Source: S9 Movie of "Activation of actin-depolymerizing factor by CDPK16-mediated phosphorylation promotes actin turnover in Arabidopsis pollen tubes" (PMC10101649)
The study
The authors ask whether the calcium-dependent protein kinase CDPK16 acts on the actin-binding protein ADF7 and on actin filaments in Arabidopsis thaliana pollen, using mutants, biochemistry and live imaging.

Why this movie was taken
It is part of the description of where CDPK16 sits in the cell. Pollen grains come from cdpk16-2 mutant plants carrying CDPK16 fused to eGFP under its own promoter (proCDPK16::gCDPK16-eGFP; cdpk16-2). Green is the CDPK16-eGFP signal; there is no second marker. Single panel of fluorescence imaging with four pollen grains in the field, filmed over the period of germination, when a pollen tube may emerge from a grain. One frame every 30 s, 29 frames, with a printed clock from 0 to 840 s. Scale bar 10 µm. The caption says white arrows mark growth direction. Whether each frame is a single optical plane or a projection is not stated.

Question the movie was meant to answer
Where is CDPK16-eGFP in pollen grains, and does its distribution change over the course of germination, and if so where?

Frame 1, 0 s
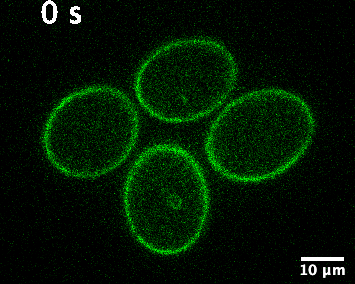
Each pollen grain is a large vegetative cell that carries the sperm cells and, on germinating, pushes a tube out through the wall at one site. In pollen generally, this requires a local calcium rise, targeted exocytosis and rapid turnover of actin filaments that guide vesicles to that site. CDPK16 could link these: calcium binding to its EF-hands would activate the kinase, and the study asks whether it then acts on ADF7, which severs and depolymerises actin. The movie tests where the kinase sits and whether it redistributes as a tube emerges.

At the start, all four grains are ungerminated, with smooth oval outlines and no bulge. CDPK16-eGFP lines the whole periphery of each grain, with only a faint signal in the cytoplasm, so most of the kinase is probably at the plasma membrane. Many CDPKs are held there by N-terminal lipid modifications, although wall autofluorescence could add to the rim. The rim is uneven: around the uppermost grain it is nearly twice as strong on the side toward the left grain as on the far side. That is a broad arc, which optics may contribute to, and no grain shows a compact cap marking a future germination site. The lowest grain also contains a ring about 3 µm across, and the uppermost a short streak; these may be internal membranes, perhaps the one enclosing a sperm cell, but no second marker identifies them.

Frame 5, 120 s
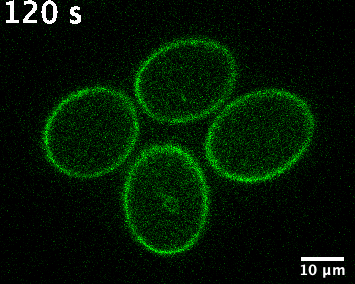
The uppermost grain shows the first sign of a local change: on the side facing the gap between the left and lowest grains, a short stretch of its CDPK16-eGFP rim fades between 60 and 120 s, losing about a third of its peak strength, while the stretches on either side hold. The rim there moves outward by no more than half a micrometre, so no clear bulge exists yet. The kinase, or the wall or membrane carrying the signal, is therefore already changing at one place, by loss rather than accumulation. Local membrane insertion could dilute the label, or the wall may be starting to give way and tilt the rim out of focus. The other three grains remain evenly outlined and ungerminated.

Inside the lowest grain, the labelled ring persists, shifting by about a micrometre, then blurs by 120 s as a faint strand appears beside it, toward the grain's upper pole. A lasting ring that drifts and changes outline suggests a membrane-bound body carried in moving cytoplasm. In Arabidopsis one sperm cell bears a tail-like extension within the vegetative cell's inner membrane (PMC9909283), which such a ring and strand would resemble, but the body may equally have tilted or left focus. The uppermost grain's short streak also persists, appearing nearly dot-like at 60 s, so it is probably a real structure.

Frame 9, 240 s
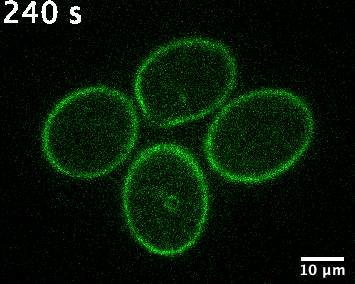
The uppermost grain has begun to germinate where its rim had faded. By 150 s its rounded side facing the gap between the left and lowest grains has become a blunt corner about 1 µm further out, and it keeps advancing at roughly 0.7 µm per minute, to nearly 2 µm beyond the original outline by 240 s. Faintly labelled cytoplasm fills the bulge, so this is living cell content moving out. Turgor is probably pushing out a patch of locally loosened or split wall, since the flanks straighten toward the corner while the rest of the grain keeps its shape; Arabidopsis tubes break directly through the outer wall (PMC4404733).

CDPK16-eGFP does not build up at this site. The rim thins further there, and by 240 s a faint stretch a few micrometres long separates two bright flanks and stands little above the cytoplasm behind it. Newly inserted membrane may be diluting the kinase, or the autofluorescent outer wall may have opened, which would mean that wall contributes to the rim elsewhere. A membrane curving out of focus could add to the effect.

The other three grains remain ungerminated. The lowest grain's ring is crisp again, so its earlier blurring was probably tilt or focus, not loss.

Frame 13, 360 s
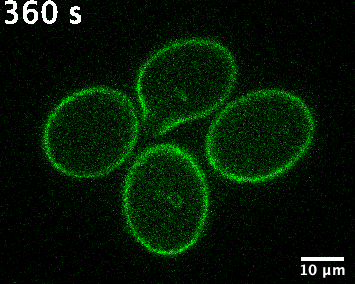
The uppermost grain is turning its bulge into a young pollen tube: its flanks change from straight to inward-curving and form a neck 4-5 µm wide, aimed between the left and lowest grains. The cytoplasm inside it advances by about 2 µm over the two minutes, to nearly 4 µm beyond the original outline, and the clearer flank lengthens by a similar amount. Outgrowth is thus continuing at about 1 µm per minute, probably driven by turgor with exocytosis supplying wall and membrane.

CDPK16-eGFP borders the new flanks strongly but stays faint across the apex. The neck looks open-ended, yet its cytoplasm stops at a definite front against the darker gap, so an apical membrane must be there with little label. Lengthening of the labelled flank favours kinase at the tube membrane over wall autofluorescence alone, though outer wall bent outward could contribute. The kinase may reach membrane only after it leaves the apex, or fresh secretion may dilute it there; tilt of the curved apex could also weaken it.

The internal streak lengthens, then shortens and tilts without clearly entering the tube. The lowest grain's ring becomes oval, consistent with a mobile body. The other three grains remain ungerminated.

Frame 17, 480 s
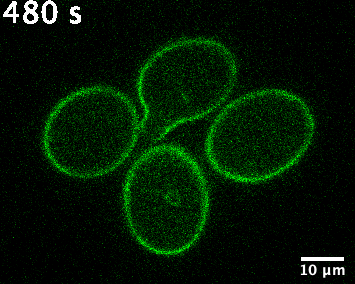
The uppermost grain keeps extending its tube, which now has a recognisable base: the flank beside the left grain curves in to a sharp waist and then turns outward, running toward the gap between the left and lowest grains. This flank gains roughly 3 µm of labelled length over the two minutes and comes up against the left grain. The opposite flank gains less, so the young tube may be bending, or its sides may lie at different depths. The cytoplasm inside advances by 1-2 µm, to about 5.5 µm beyond the original outline, so growth continues at close to its earlier pace.

CDPK16-eGFP follows this growth, but each new stretch is fainter than the older waist, and no bright cap closes the cytoplasm-filled front. Such a fading edge fits kinase accumulating after membrane leaves the tip, or fresh secretion diluting it there. Loss of focus at the tip is less likely as the only cause, since the cytoplasm there stays visible. Continued lengthening makes folded-back outer wall alone a less likely source.

The internal streak stays in the grain body. The lowest grain's ring rounds up, then turns angular, as a tumbling or deformable body would. The other grains remain ungerminated.

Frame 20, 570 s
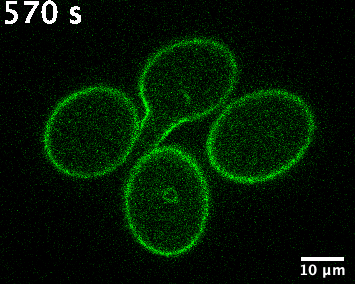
The uppermost grain's outgrowth is becoming a true tube, with two nearly parallel sides 4-5 µm apart heading into the gap between the left and lowest grains. Its cytoplasm-filled front reaches about 7 µm beyond the original outline, an average of about 0.9 µm per minute since the bulge began. The flank facing the lowest grain gains only 1-2 µm, mostly after 510 s, but turns more steeply and now meets that grain's rim; this catching up argues against a lasting bend. The opposite flank straightens below a sharper waist and merges with the left grain's rim. The left and lowest grains are at most 0.1-0.2 µm further apart than at 480 s, so any pushing by the tube is barely detectable. The side of the germinating grain above the waist has drawn inward, as it would if pressed by the left grain.

CDPK16-eGFP is now about a quarter stronger on flank stretches that faded out at 480 s, while the leading end still lacks a labelled cap. That fits kinase building up as membrane matures behind the tip, but better focus could contribute, and a steeply curved apex would look faint.

The streak stays in the grain body, the lowest grain's ring sharpens again, and the other three grains remain ungerminated.

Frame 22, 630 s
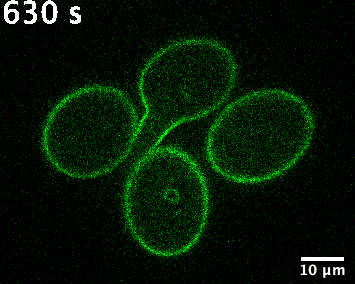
The uppermost grain's tube continues into the gap between its neighbours, but only about 1 µm of new flank is visible in this minute, on the side facing the lowest grain, where it runs further along that grain's rim. The left and lowest grains move apart by about 0.3 µm in the same minute, while the right and lowest grains keep their spacing. The tube is therefore probably beginning to wedge its two neighbours apart, although so small a shift in one group of grains is not proof. The tip cannot be resolved from the closely spaced rims, so slow flank gain need not mean slow growth.

CDPK16-eGFP forms sharp, continuous lines along both flanks, at least as bright as the grain's strongest rim and about twice its far rim. Part of that contrast is old, since this side of the grain was already nearly twice as bright as the far side before germination. The germinating grain's own free rim has dimmed by about a tenth since the start while the other grains' rims hold, so bleaching is an unlikely cause; kinase moving with membrane into the tube, or a change in the grain's shape or tilt, would fit. The apex still has no labelled cap.

The internal streak fades but stays in the grain body. The lowest grain's ring persists, and the other three grains remain ungerminated.

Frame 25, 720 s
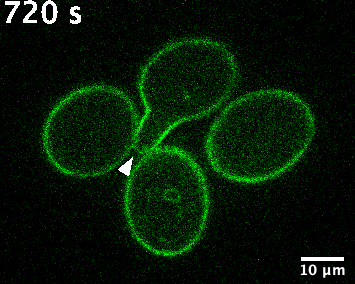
The uppermost grain's tube now shows its leading end: from 660 s a faint edge bridges the two flanks where the left and lowest grains nearly touch, about 10 µm beyond the waist, with dark medium visible beyond it, and it is clearer by 720 s. The flank beside the left grain also separates from that grain's rim and can be followed down to this edge. The apex is therefore a closed dome. The dome lies within about 1 µm of where the cytoplasm had reached by 570 s, and its edge moves only about 0.3 µm between 660 and 720 s, so growth has probably slowed as the tube fills the narrow gap.

CDPK16-eGFP thus reaches the tip membrane, but much more weakly than the bright shanks. This fits fresh secretion diluting the kinase at the apex before it builds up behind, though an edge tilted in depth would also look faint.

The left and lowest grains stay about half a micrometre further apart than at the start, with no clear further opening, which supports gentle wedging by the tube rather than passing jitter. The internal streak contracts to a dot, probably end-on or leaving focus; the ring persists, and the other grains remain ungerminated.

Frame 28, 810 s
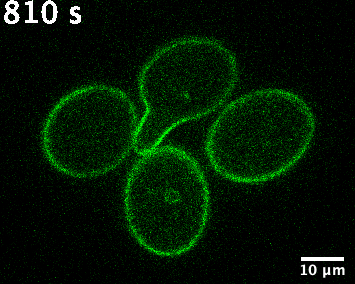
The uppermost grain's tube holds its length while its apex becomes a distinct, closed dome. The leading edge still lies about 10 µm beyond the waist, wedged where the left and lowest grains nearly touch, and any advance in this plane over 90 s is at most about 0.2 µm. Growth has probably slowed against the neighbours, although the tip could be growing out of plane.

CDPK16-eGFP at the apex strengthens from a faint edge to a continuous line, mostly by 750 s, joining the flank beside the left grain around a blunt corner. If secretion has slowed, dilution would ease and the kinase could fill in the tip membrane, as the earlier idea predicts. The shanks stay constant meanwhile, so a general gain in focus is not seen, though the dome alone could have come into plane or begun to overlap the lowest grain's rim. The shanks remain brighter than the dome, so the kinase still shows no apical enrichment.

The uppermost grain's internal body stays a compact dot or very short streak. The lowest grain's ring blurs, then returns angular, and the other three grains remain ungerminated.

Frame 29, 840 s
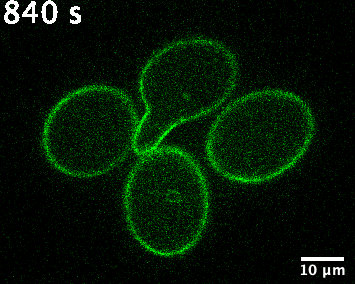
The uppermost grain's tube does not measurably lengthen in these last 30 s. Its apex stays wedged where the left and lowest grains nearly touch, consistent with growth slowed by its neighbours or continuing out of plane. CDPK16-eGFP now runs more clearly down the flank beside the left grain and around the rounded corner into the apex, so the kinase appears to border the whole tube. The dome has gained again and is about three-quarters as bright as the shanks, which have not changed; this fits filling-in of the tip membrane, although the dome coming into focus could explain it as well.

Over the movie, CDPK16-eGFP stays mainly at the cell periphery, probably the plasma membrane, and extends along the new tube. It never forms an apical cap; instead the exit site faded before it bulged, and the tip stayed faint until growth had slowed. A kinase placed there could meet ADF7 near cortical actin, but neither actin nor kinase activity is shown here.

The internal body stays compact in the grain and the lowest grain's ring becomes faint and broken, within their earlier fluctuations. Three grains do not germinate within the 840 s.

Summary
A germinating pollen grain converts turgor into a tube by loosening its wall at one site and adding membrane and wall there by exocytosis, guided in pollen generally by calcium and dynamic actin. CDPK16, a calcium-dependent kinase, could link calcium to actin through ADF7, but this movie shows only where the kinase sits.

At 0 s, CDPK16-eGFP lines all four ungerminated grains, with weak signal inside. Between 60 and 120 s a short stretch of the uppermost grain's rim fades by about a third; from 150 s that site bulges. Cytoplasm then advances at about 0.9 µm per minute until 570 s. Flanks curve into a neck by 360 s and become nearly parallel tube sides by 570 s, with CDPK16-eGFP following them while the apex stays faint. The closed tip is first resolved at 660 s, about 10 µm beyond the waist. It then advances by less than about half a micrometre while its label strengthens until 840 s, probably because neighbours block it or it grows out of plane. Three grains do not germinate.

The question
The movie answers this in part. CDPK16-eGFP is mainly at the grain periphery, probably the plasma membrane (0 s), with weak cytoplasmic signal and small internal structures. Its distribution changes in the one germinating grain: it fades at the exit site before and during bulging (60-240 s), extends along the tube flanks (360-570 s), and borders the apex once growth slows (660-840 s). No apical cap precedes or accompanies emergence. The flanks become about twice as bright as the grain's far rim, but that side was already brighter before germination. Bleaching is unlikely to explain the pattern, since the other grains' rims hold while the germinating grain's own free rim dims by about 15%. Focus, overlap and wall autofluorescence were not controlled. Actin, ADF7 and kinase activity are not shown.

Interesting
First, label thins at the exit site before the bulge, stays low at the growing tip and fills in there after growth slows. New membrane may dilute the kinase, which then accumulates behind the tip. The paper's movie of a growing tube (S10) agrees: its apex stays near cytoplasmic level while its shanks are about four times brighter. Confidence is moderate, since an apex tilted in depth also looks faint. Ratio imaging against a uniform membrane marker in z-stacks, plus FRAP, would test this.

Second, the lowest grain holds a labelled ring about 3 µm across, and the germinating grain a streak that changes length and tilt without entering the tube. Both persist, so I am confident they are real structures, but not of their identity. They could be the vegetative-cell membrane that encloses sperm cells (PMC9909283) or another endomembrane. Staying in the grain would not exclude sperm, which enter Arabidopsis tubes only after rapid tip growth begins (PMC4404733); sperm, nuclear and vacuolar markers would decide.

Third, the germinating grain's side just above the waist draws inward by about 1 µm between 240 and 570 s while its far side moves by no more than about 0.3 µm, and the left and lowest grains end about 0.6 µm further apart. The tube is probably wedging between its neighbours while being pressed by them, though the grain may also reshape as contents leave. Confidence is low to moderate from one grain; volume imaging of isolated grains would separate these.

